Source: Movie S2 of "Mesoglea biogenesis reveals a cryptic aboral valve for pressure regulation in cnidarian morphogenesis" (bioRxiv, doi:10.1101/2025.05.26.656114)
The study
The authors examine how the mesoglea, the extracellular matrix layer between the two tissue layers of the sea anemone Nematostella vectensis, is built, and what it does while larvae become polyps.

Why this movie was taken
To follow whole-animal development when matrix chemistry is altered. Larvae 3 days old were placed singly in wells of a 384-well plate and kept in the same solution at 27 °C. After a title card, there are three parts, in this order: 0.1% DMSO (vehicle control); 50 µM GM6001, a broad matrix metalloproteinase inhibitor; 50 µM 2,2'-bipyridine (BPY), a prolyl-4-hydroxylase inhibitor that impairs collagen hydroxylation. Imaging is brightfield on an Acquifer screening microscope, 4x objective, one frame every 5 min for about three days; there is no fluorescent marker. The printed clock is hh:mm and may restart with each part. The bright disc is presumably the well. Blurred shapes at its edge in the last frame are not identified. No scale bar is stated.

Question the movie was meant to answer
How do the body shape and size of each animal change over time, and do they differ between the three conditions?

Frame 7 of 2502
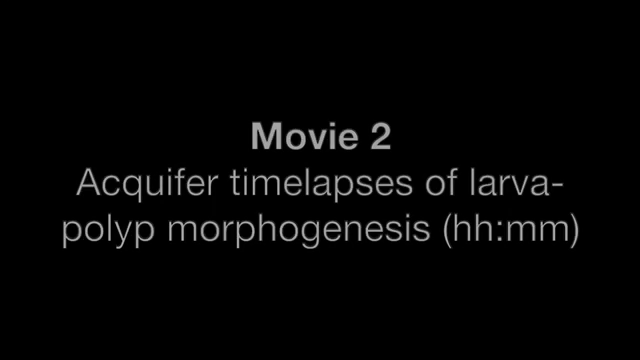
The system is a Nematostella larva, a planula, turning into a polyp. Its body is two epithelia, an outer ectoderm and an inner endoderm (gastrodermis), bonded to a thin mesoglea of collagens, laminins and other matrix proteins between them. From other work, the ciliated planula swims, then settles, elongates along its oral-aboral axis and grows tentacle buds around the mouth. Muscle-like endodermal cells squeeze a fluid-filled gut cavity, and that pressure helps lengthen and inflate the body. Early on the animal lives on yolk, so much of the change is tissue being reshaped rather than fed growth.

The mesoglea has to hold that load yet yield to permanent change. The experiment pushes on both sides of this balance: GM6001 should block metalloproteinases that cut and remodel matrix, while BPY, an iron chelator, should starve prolyl-4-hydroxylase, leaving collagen helices less stable and poorly secreted. Because BPY can also hit other iron-dependent enzymes, and GM6001 proteases with non-matrix targets, a shape defect alone would not prove a mesoglea defect. DMSO sets the normal course.

No animal is visible yet; the title card only announces larva-to-polyp morphogenesis, so the starting shape, size and behaviour remain to be seen.

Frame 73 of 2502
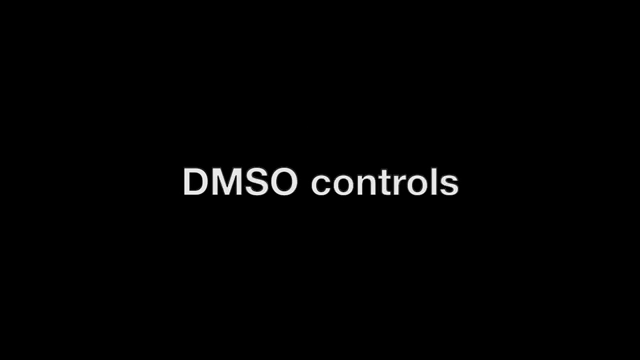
The vehicle-treated larva comes next, but no animal is visible yet: the card only announces the DMSO controls, so nothing has been learned so far about its shape, size or behaviour. In this control, metalloproteinases and prolyl-4-hydroxylase should both be working, so the larva can in principle cut old mesoglea and lay down properly hydroxylated collagen while its epithelia reshape. At 0.1%, DMSO is usually well tolerated by aquatic embryos, though only an untreated animal could show that the solvent and the small, closed well have no effect of their own.

What to follow is when the animal stops roaming, and whether its length then increases for good. A muscular polyp shortens and re-extends within minutes, so a single long or short frame says little; growth or remodelling should show as a lasting shift in the lengths it returns to.

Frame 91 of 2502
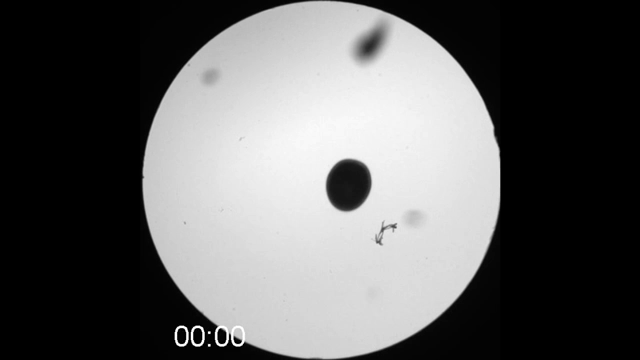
The control larva starts its transition as a compact, nearly round planula: its outline is smooth, only about 1.15 times longer than wide, and spans roughly one-seventh of the well. No tentacle buds or mouth show, so I cannot yet tell its oral from its aboral end. The body blocks almost all the light, probably because yolk-laden cells absorb and scatter it, so the gut cavity, the two epithelia and the mesoglea are hidden. Its clearing later, if it comes, could reflect yolk use, thinning of the body wall or a fluid-filled cavity.

This roundness is one instant. It could be the resting shape of a larva that has not begun to elongate, a brief contraction, or a longer body seen partly end-on, and only later frames can separate these. The blurred, tapered object near the well wall is not identified; since larvae were placed singly, I do not count it as a second animal.

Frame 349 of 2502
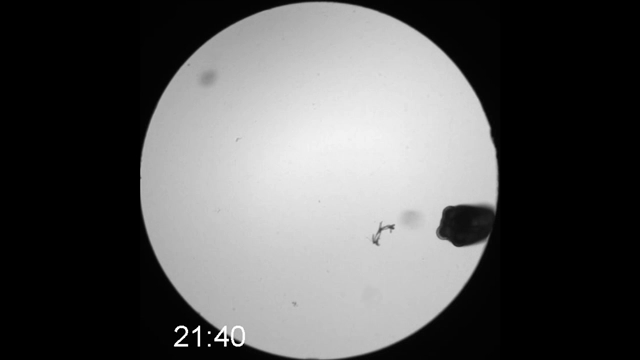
The control larva is becoming a polyp, with most of the visible change packed between about 14 and 18 hours. Until then it stays a compact ovoid that roams the well, probably driven by ectodermal cilia. It is out of view at 10:50, so its shape then is unknown. By 14:10 a paler rim, probably ectoderm, outlines a dark yolky core.

By 17:55 the body is about 1.7 times longer than wide, lobed at one end, with paler lengthwise bands inside that may be gut cavity between endodermal folds (mesenteries). At 21:40 rounded bumps crown the end facing into the well. These are most likely tentacle buds, making that end oral. Their outgrowth needs local reshaping of both epithelia and, presumably, the mesoglea beneath.

The body looks shorter now, but its aboral part is blurred and cut off at the wall, so contraction, tilt and concealment cannot be separated. It has also moved since 17:55, so budding has begun before it stays in one place.

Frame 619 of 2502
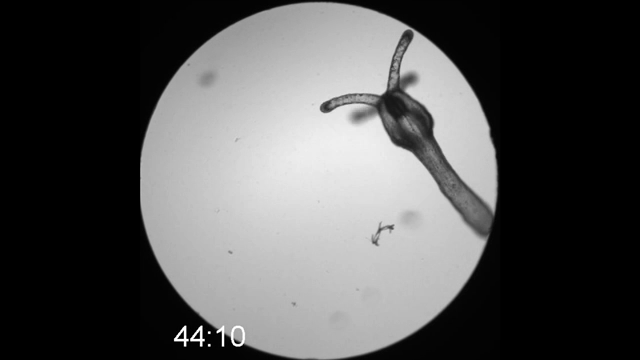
The control animal has become a four-tentacled primary polyp and has filled with fluid as well as reshaping its tissue. Its aboral end stays at one place on the wall while the oral end swings, so it has settled, though attachment itself is not visible. The buds are knobs at 25:25 and fingers by 29:10, confirming the oral end. By 44:10 they are long, pale tubes, consistent with cavity extending into them; their dark tips probably pack stinging cells.

The visible column lengthens from roughly a quarter of the well at 29:10 to about half by 40:25, while its width falls only slightly. Its estimated volume, assuming a round cross-section, is about twice that of the fully visible larva at 15:50-17:30. Water drawn into the cavity is the likeliest source; wall thinning and yolk use would help it clear, exposing a dark pharynx and lengthwise mesenteries. The mesoglea presumably yields and is rebuilt.

Muscle is already working: at 31:15 the tentacles are withdrawn into a blunt column and are out again by 31:40. The oral half bulges above a narrow lower column at 37:30 and again at 44:10, the first bulge gone within 25 minutes. Circular muscle displacing cavity fluid fits both, so the bulge is not growth.

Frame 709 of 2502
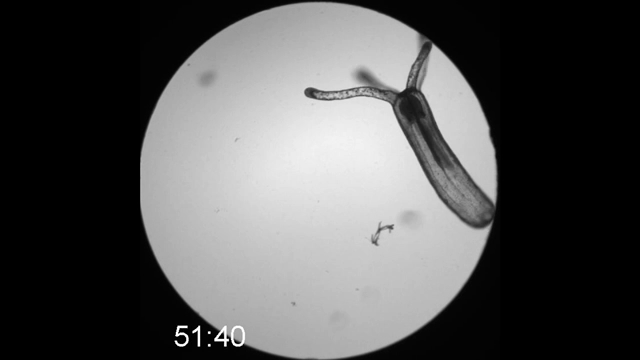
The control polyp is now working as a hydraulic, muscular animal, and its shape changes over these hours are mostly reversible. The oral bulge of 44:10 is gone by 45:25, supporting a passing squeeze on cavity fluid over growth. The column then lengthens to about 0.55-0.6 of the well by 47:55 and shortens to a little over 0.4 by 51:40, when it is also stouter. Longitudinal muscle in the endoderm and mesenteries probably contracts around fluid that cannot quickly escape, so lost length becomes width. The mesoglea presumably stretches and recoils with each cycle while keeping the epithelia joined.

The oral end swings across the well at 46:40 and is back by 47:55, while the base keeps its place, as expected if one side contracts more strongly. Beneath the pharynx, dark strands, probably the thickest mesenteries, now run well down the clearer column. Four tentacles remain with no new buds, so the primary body plan appears to be holding.

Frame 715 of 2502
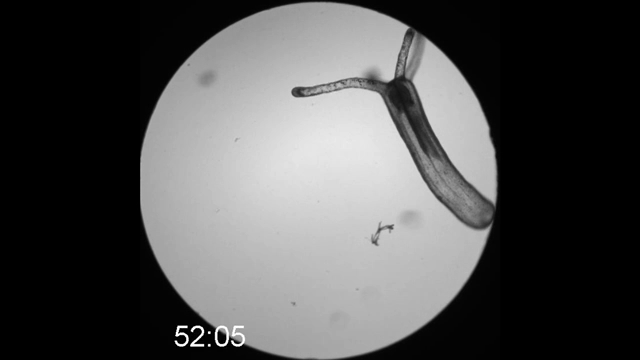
The control polyp is partly re-extending after the contraction seen at 51:40. In 25 minutes its column regains roughly a tenth of its length, from a little over 0.4 to about 0.46 of the well, while the aboral end keeps its place at the wall. That fits longitudinal muscle relaxing while circular muscle tone and cavity fluid push the body out again. Growth is unlikely, because the animal was already longer at 47:55.

The recovery looks uneven: the distance from the mouth end to the tip of the dark mesentery strands barely changes, so most of the added length lies in the clearer aboral column. That region may be relaxing first, or be more compliant, though a change in tilt could contribute.

The column also bends more. The two sharply seen tentacles keep nearly their former length, while the blurred one beside the mouth looks shorter, probably because it now points along the line of view.

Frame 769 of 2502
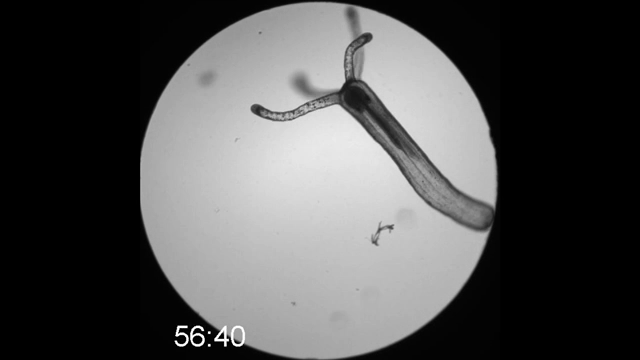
The control polyp spends these hours swinging, then relaxing back to a length it has reached before, so this is muscular posture rather than growth. By 53:20 its oral end has swept toward the middle of the well and the column is short and stout, about 0.44 of the well; it has swung back by 54:10. It then lengthens gradually to roughly 0.55 by 55:50-56:40, close to the 47:55 value. The base keeps its place throughout, while a strong bend in the lower column at 55:50 largely straightens by 56:40, probably as one-sided longitudinal contraction eases.

Most of the gain again lies aboral to the dark mesentery strands, where the column also narrows. That fits cavity fluid redistributed by circular muscle tone, and supports a more extensible or more relaxed aboral region. The mesoglea presumably lets this happen elastically.

The blurred tentacle by the mouth looks long again by 54:10, supporting foreshortening earlier. The animal still has four tentacles.

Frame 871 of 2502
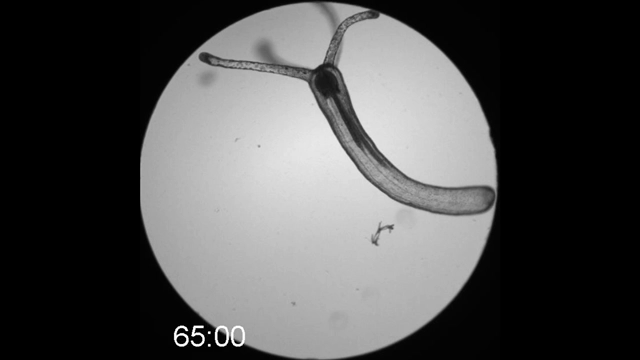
The control polyp keeps cycling between shortening and extension, and its extended length now exceeds its earlier peaks. The column reaches about 0.63 of the well between 58:20 and 60:50, with a dip at 60:00, drops to roughly 0.51 at 62:05, and is near 0.67 at 65:00. Such swings within hours are mainly muscle acting on cavity fluid.

The strongest one is a whole-body withdrawal: at 63:20 the animal is curled against the wall, its tentacles out of sight and its visible column under half its former length. By 63:45 it is long again with tentacles spread. Longitudinal muscle of the column and tentacles probably fired together, and the wall recovered within 25 minutes, as an elastic mesoglea would allow. What triggered it is not visible.

Because shortening can be this deep, the longer peaks say little by themselves about growth. Estimated volume is at most about a tenth higher at 64-65 h than at 56:40, so slow water uptake or yielding may contribute, but fuller relaxation alone remains possible.

Compared with 56:40, both the oral region carrying the dark mesentery strands and the clearer aboral region are longer, so stretch is not confined to the aboral column. By 65:00 the aboral end has shifted slightly along the wall, so its anchorage is not rigid. There are still four tentacles.

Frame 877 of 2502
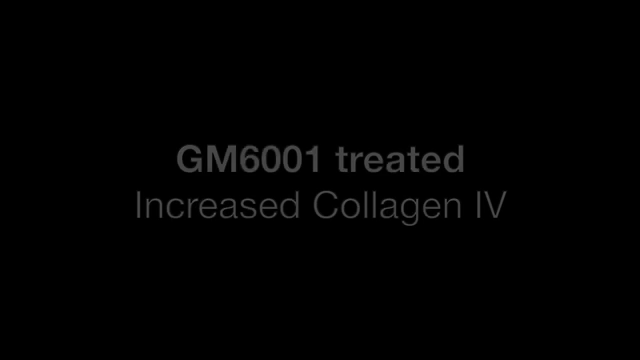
The control record ends with a settled, four-tentacled polyp about 0.67 of the well long. The next animal faces GM6001, and none is visible yet. The card adds "Increased Collagen IV", which is the authors' statement and cannot be checked in brightfield.

In other animals, collagen IV forms the sheet-like network of basement membranes, and in the mesoglea such sheets should lie beneath both epithelia, flanking the fibrillar collagens. If metalloproteinases normally clear it, blocking them while secretion continues would let it build up. The network might then resist lasting stretch, keeping the body short or stout, or slow tentacle outgrowth. The opposite is also possible, since added collagen IV could support the epithelia as they elongate.

Budding and settling compared with the control will show whether development is delayed overall. If muscle cycling persists but the extended length stays low, a less yielding matrix becomes more likely than general ill health, though one animal per condition cannot settle it.

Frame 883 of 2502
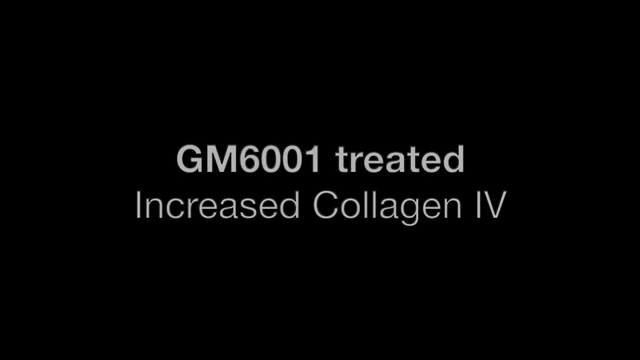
The GM6001-treated animal is still not visible, as the same title card is only becoming clearer, so its shape, size and behaviour remain unknown and the earlier expectations stand untested.

One point affects how to read what comes next. GM6001 works by binding the catalytic zinc of metalloproteinases, and from other work it can also inhibit some related enzymes, such as ADAMs, which shed proteins from cell surfaces. A change in body shape could therefore come from altered signalling between cells as well as from uncleared collagen IV. The enzymes are also blocked only from the larval stage onward, so any matrix cut or laid down before then should already be in place. An early larva that resembles the control would not mean the drug is inactive; its effect should show mainly once lasting elongation demands remodelling.

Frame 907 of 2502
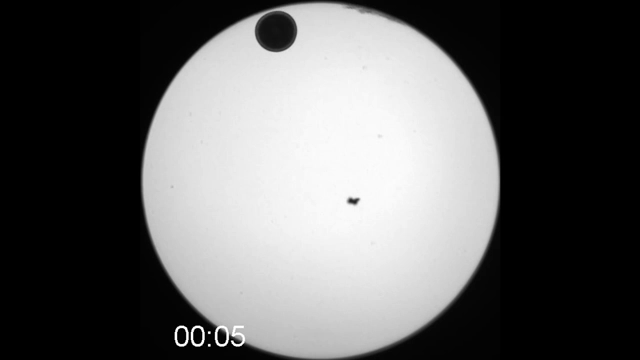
The GM6001-treated animal starts as a compact, smooth, nearly circular larva with no tentacle buds or visible mouth, so it has not begun any visible polyp formation. It spans about 0.12 of the well, against about one-seventh for the control's longer axis at its start. That gap need not be a drug effect: the clock has restarted and reads only 00:05, and a planula seen end-on along its oral-aboral axis would look round and small whatever its length. Normal variation between larvae or a brief contraction would also fit.

A thin, paler rim, probably ectoderm, surrounds an opaque core, probably yolk-rich endoderm. I first noted this layering in the control at 14:10, but focus and orientation affect how clearly it shows, so it does not establish that this larva is more advanced. Both epithelia look intact in outline. Whether it swims, and whether it can elongate with its metalloproteinases inhibited, remains to be seen.

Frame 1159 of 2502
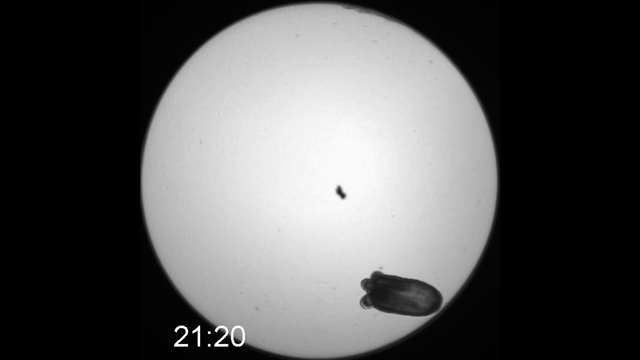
The GM6001-treated larva is becoming a polyp, so metalloproteinase inhibition has not stopped elongation or bud formation. By 03:50 it is about 1.3 times longer than wide, and its width roughly matches the earlier disc, so that roundness was probably an end-on view. One end is squared off at 06:20 and bumps ring it by 07:10, about ten hours before the control became lobed. With one animal each, this may only mean it started older.

The body already stretches and shortens within an hour, from about 0.21 of the well at 06:20 to 0.17 and back, so muscle probably acts early. The lengths it returns to rise, reaching about 0.28 at 19:40-20:05 before 0.24 at 21:20, while width stays near 0.10. Its projected area therefore grows, suggesting that the cavity is filling. Paler lengthwise bands, probably gut cavity between mesenteries, appear aboral to a dark region that may be the forming pharynx. From 14:15 the aboral end stays close to one place while the oral end swings, suggesting settlement.

The tentacles are still rounded knobs at 21:20, some 14 hours after bumps appeared; the control went from lobed to finger-like in about 11. This hints at slow outgrowth, perhaps because uncleared matrix resists local stretching, though contraction could also shorten them. It is too early to call the column stunted.

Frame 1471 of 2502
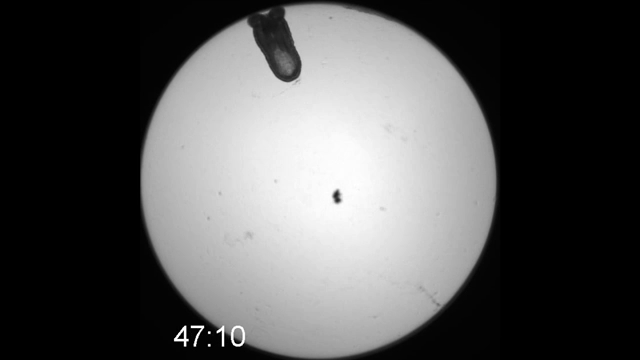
The GM6001-treated polyp keeps differentiating and moving its muscles, but its elongation halts and then starts to reverse. The column swings around 0.28 of the well for some ten hours, reaching 0.30-0.31 at 29:40 and again at 37:10-38:00. It drops to about 0.25 at 38:25 and 0.22 by 47:10, though the oral end is often partly hidden at the wall. Width does not rise as length falls, so fluid has probably left the cavity; tilt could contribute, and no outlet is visible. The control had reached about half the well by 40:25. The tentacles are still short knobs, some with pale centres that suggest a cavity.

The body wall has cleared to show the pharynx and mesenteries, so general developmental arrest is unlikely. A tight aboral neck at 38:25, replaced by a mid-column waist at 43:50, shows that circular muscle can still displace cavity fluid. Matrix that yields poorly could explain the halt; altered signalling or weaker inflation remains possible. It would not by itself explain the loss of size.

The animal keeps to one stretch of wall until 38:25, then leaves and visits opposite sides of the well by unseen means, so any hold was temporary. A streak of fine particles is left where it had rested. Part of it was there by 37:35, so it could be shed mucus as easily as expelled contents.

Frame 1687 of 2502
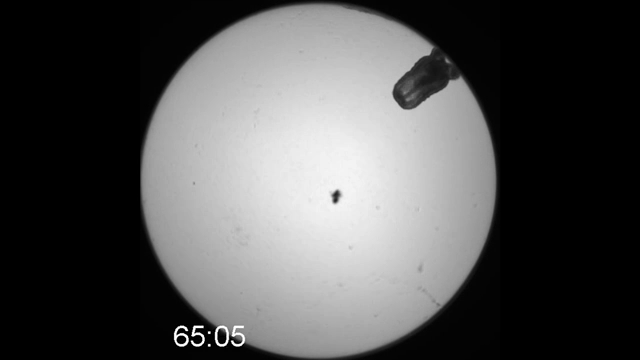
The GM6001-treated polyp stays short, unsettled and smaller than at its own peak, so it has not merely failed to lengthen. From about 48 h its column holds near 0.2 of the well, against 0.28-0.31 between 28 and 38 h and 0.5-0.67 in the control. Its projected area is about a quarter to a third below its 30-35 h value, while its width is no greater. Longitudinal contraction alone would have widened it, so part of the cavity fluid has probably gone and not been regained; its oral end, often cut off at the wall, exaggerates the loss somewhat. The tentacles are still knobs, with pale centres at 59:15 that suggest cavity reaching into them. Mesenteries show through the aboral cavity, so the internal plan persists.

The column's edge is finely scalloped at 59:15 and 65:05, where it was smooth at 29:40 and 38:00. A wall made for a fuller cavity would pucker like this when volume falls or longitudinal muscle holds it short. That points to slack or folded tissue rather than only to matrix that refuses to stretch.

The animal keeps moving from one side of the well to another to the end, crossing it between 62:35 and 64:15, and comes to rest mostly with its oral end at the wall and its aboral end free, opposite to the settled control. Cilia probably still carry it. Weak aboral adhesion could explain this, but whether protease inhibition causes it is unknown.

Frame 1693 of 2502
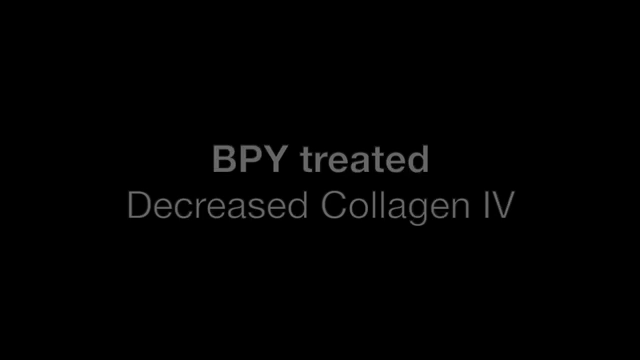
The GM6001 record closes with a polyp that budded and cleared, lengthened to about 0.3 of the well, then shrank to about 0.2. The BPY-treated larva is next and is not yet visible, so its form and behaviour are unknown. The card's "Decreased Collagen IV" is again the authors' statement, which brightfield cannot check.

From other work, prolyl-4-hydroxylase acts on collagen chains in the endoplasmic reticulum, before they are secreted. BPY should therefore starve the supply of new matrix and leave already deposited collagen largely in place, so any defect may emerge only as the epithelia expand and the old mesoglea is spread thinner.

A thinner, weaker mesoglea could yield too easily, giving a long or ballooned body, fail to bear cavity pressure and muscle load, leaving it short or misshapen, or give way so that cavity fluid escapes. Length and width need following together: contraction trades one for the other, whereas fluid loss lowers length without adding width. Shortness here too would suggest that elongation needs both matrix removal and supply. Delayed budding or poor clearing would point more to general effects of iron chelation.

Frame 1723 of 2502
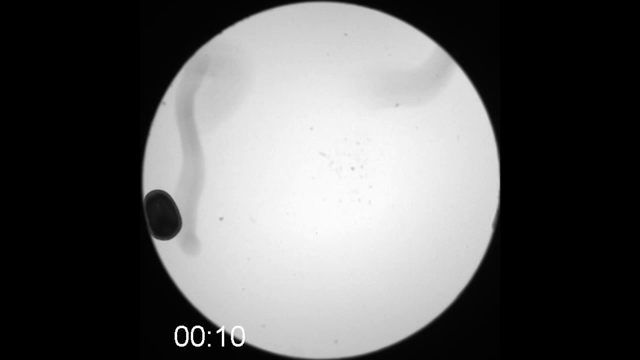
The BPY-treated animal starts as an intact, yolk-rich planula with no tentacle buds or visible mouth, so it has not visibly begun polyp formation. It is a smooth oval about 1.5 times longer than wide, and its length of roughly one-seventh of the well matches the control's at its start. Its more oval outline than either earlier larva probably reflects a side-on view or a slightly different stage. At 00:10 on the restarted clock, starved collagen supply is unlikely to have reshaped it, though exposure before recording is not stated.

A thin, paler rim, probably ectoderm, encloses an opaque core with a faint lengthwise streak that may be an early cavity or endodermal fold. The larva lies at the wall, but one view cannot show whether it is settled or pausing between swims. The long, blurred shapes nearby remain unidentified, and I do not count them as animals. Similar starting lengths make later comparison with the control simpler.

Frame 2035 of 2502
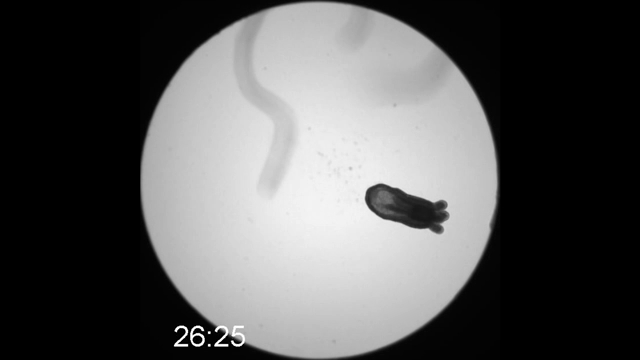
The BPY-treated larva becomes a young polyp without obvious delay, then abruptly loses part of its volume. It swims at first, appearing end-on and out of focus at 04:45, and is still a bud-free oval at 08:55. At 09:45 it is longer, with a squared oral end, and buds show by 11:25, so the visible transition takes under three hours. Pale cavity, dark pharynx and mesenteries soon follow. This argues against general arrest from iron chelation; mesoglea laid down earlier may still carry the load.

The column lengthens to about 0.32 of the well by 20-25 h with nearly constant width, so its estimated volume rises by more than half, presumably as the cavity fills. The tentacles grow from bumps to short fingers, four of them visible at 25:10.

Between 25:10 and 25:35 the column shortens by about a fifth without widening, and it is still short at 26:25, with a darker, wavy wall. Estimated volume falls by about a quarter. Longitudinal contraction alone would have made it stouter, and the body is sharp along its length, so tilt is unlikely. Cavity fluid has most likely escaped. The route is not visible: no plume is seen at either end. In another movie from this study, a shrinking BPY polyp sheds a cloud of particles at its aboral end, so an aboral leak is a good candidate.

The aboral end only creeps from 13:30 to 21:50, then shifts as the body turns, so firm settlement is unproven.

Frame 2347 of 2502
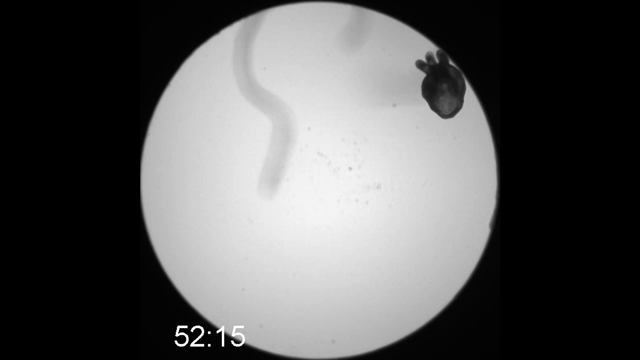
The BPY-treated polyp never regains the volume it lost, and later rounds into a short sac. Its length recovers to about 0.28 of the well at 27:40 and 30:35, below the earlier 0.32-0.35, and its estimated volume stays about a quarter below the level before 25:10. The earlier shortening was therefore part muscle posture, which reverses, and part lasting loss of cavity contents, which does not. At 31:00 the body is briefly short and wide and is long again 25 minutes later, which is what contraction at constant volume looks like.

From about 38:30 the short, wide shape no longer reverses. Length falls from 0.23 at 37:15 to about 0.18 at 38:30-38:55 and 0.17 at 45-50 h, while maximal width rises by roughly a third over its value at 26-30 h. Volume hardly changes, so in this second phase the contents are redistributed, not lost again. A mesoglea short of hydroxylated collagen may no longer resist circumferential stretch, though sustained longitudinal contraction or declining health would also fit.

The control at similar hours mostly swung between 0.4 and 0.6. The GM6001 animal also shrank, to about 0.2, but without widening, so only the BPY animal rounds up.

The tentacles remain short fingers with pale centres, probably cavity. The animal creeps along the wall, aboral end free, so it has not settled.

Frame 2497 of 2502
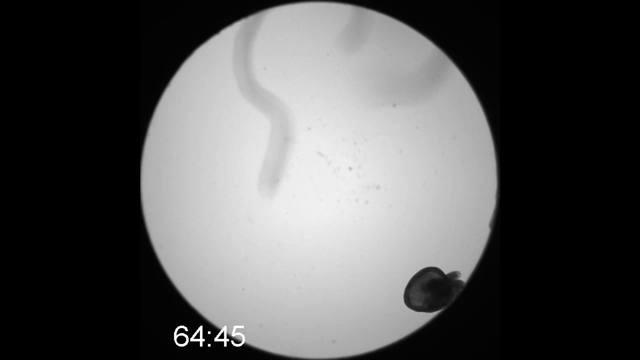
The BPY-treated polyp holds its short, sac-like form to the end of the record. Its column is often almost as wide as long, about 0.13 of the well each way, and it never returns to its earlier length. Estimated volume stays at the level reached after the loss at 25 h, so no second large loss is seen. In many views the outline is smooth around a pale aboral cavity, as expected if cavity pressure rounds a wall with little resistance to circumferential stretch.

Muscle still acts: the body is notched at 56:50, and at 63:30 a waist divides it and lengthens it for a time before it is round again at 64:20. Circular muscle can thus still move cavity fluid, but the sac returns to a round shape. Sustained longitudinal contraction would also fit.

The animal is not failing outright: it leaves the wall by 56:25 and travels around much of the well, its oral end usually leading, where before it only crept. Ectodermal cilia probably drive this, which weakens declining health as the main cause. The tentacles remain short fingers, partly hidden at the wall at 64:45.

In these single animals, the settled control extends to 0.67, the GM6001 animal reaches about 0.3 and shrinks to 0.2, and the BPY animal reaches a similar length, loses volume abruptly, then rounds up. Lasting elongation thus probably needs both matrix remodelling and collagen supply, and a wall that keeps its fluid, though off-target drug effects remain possible.

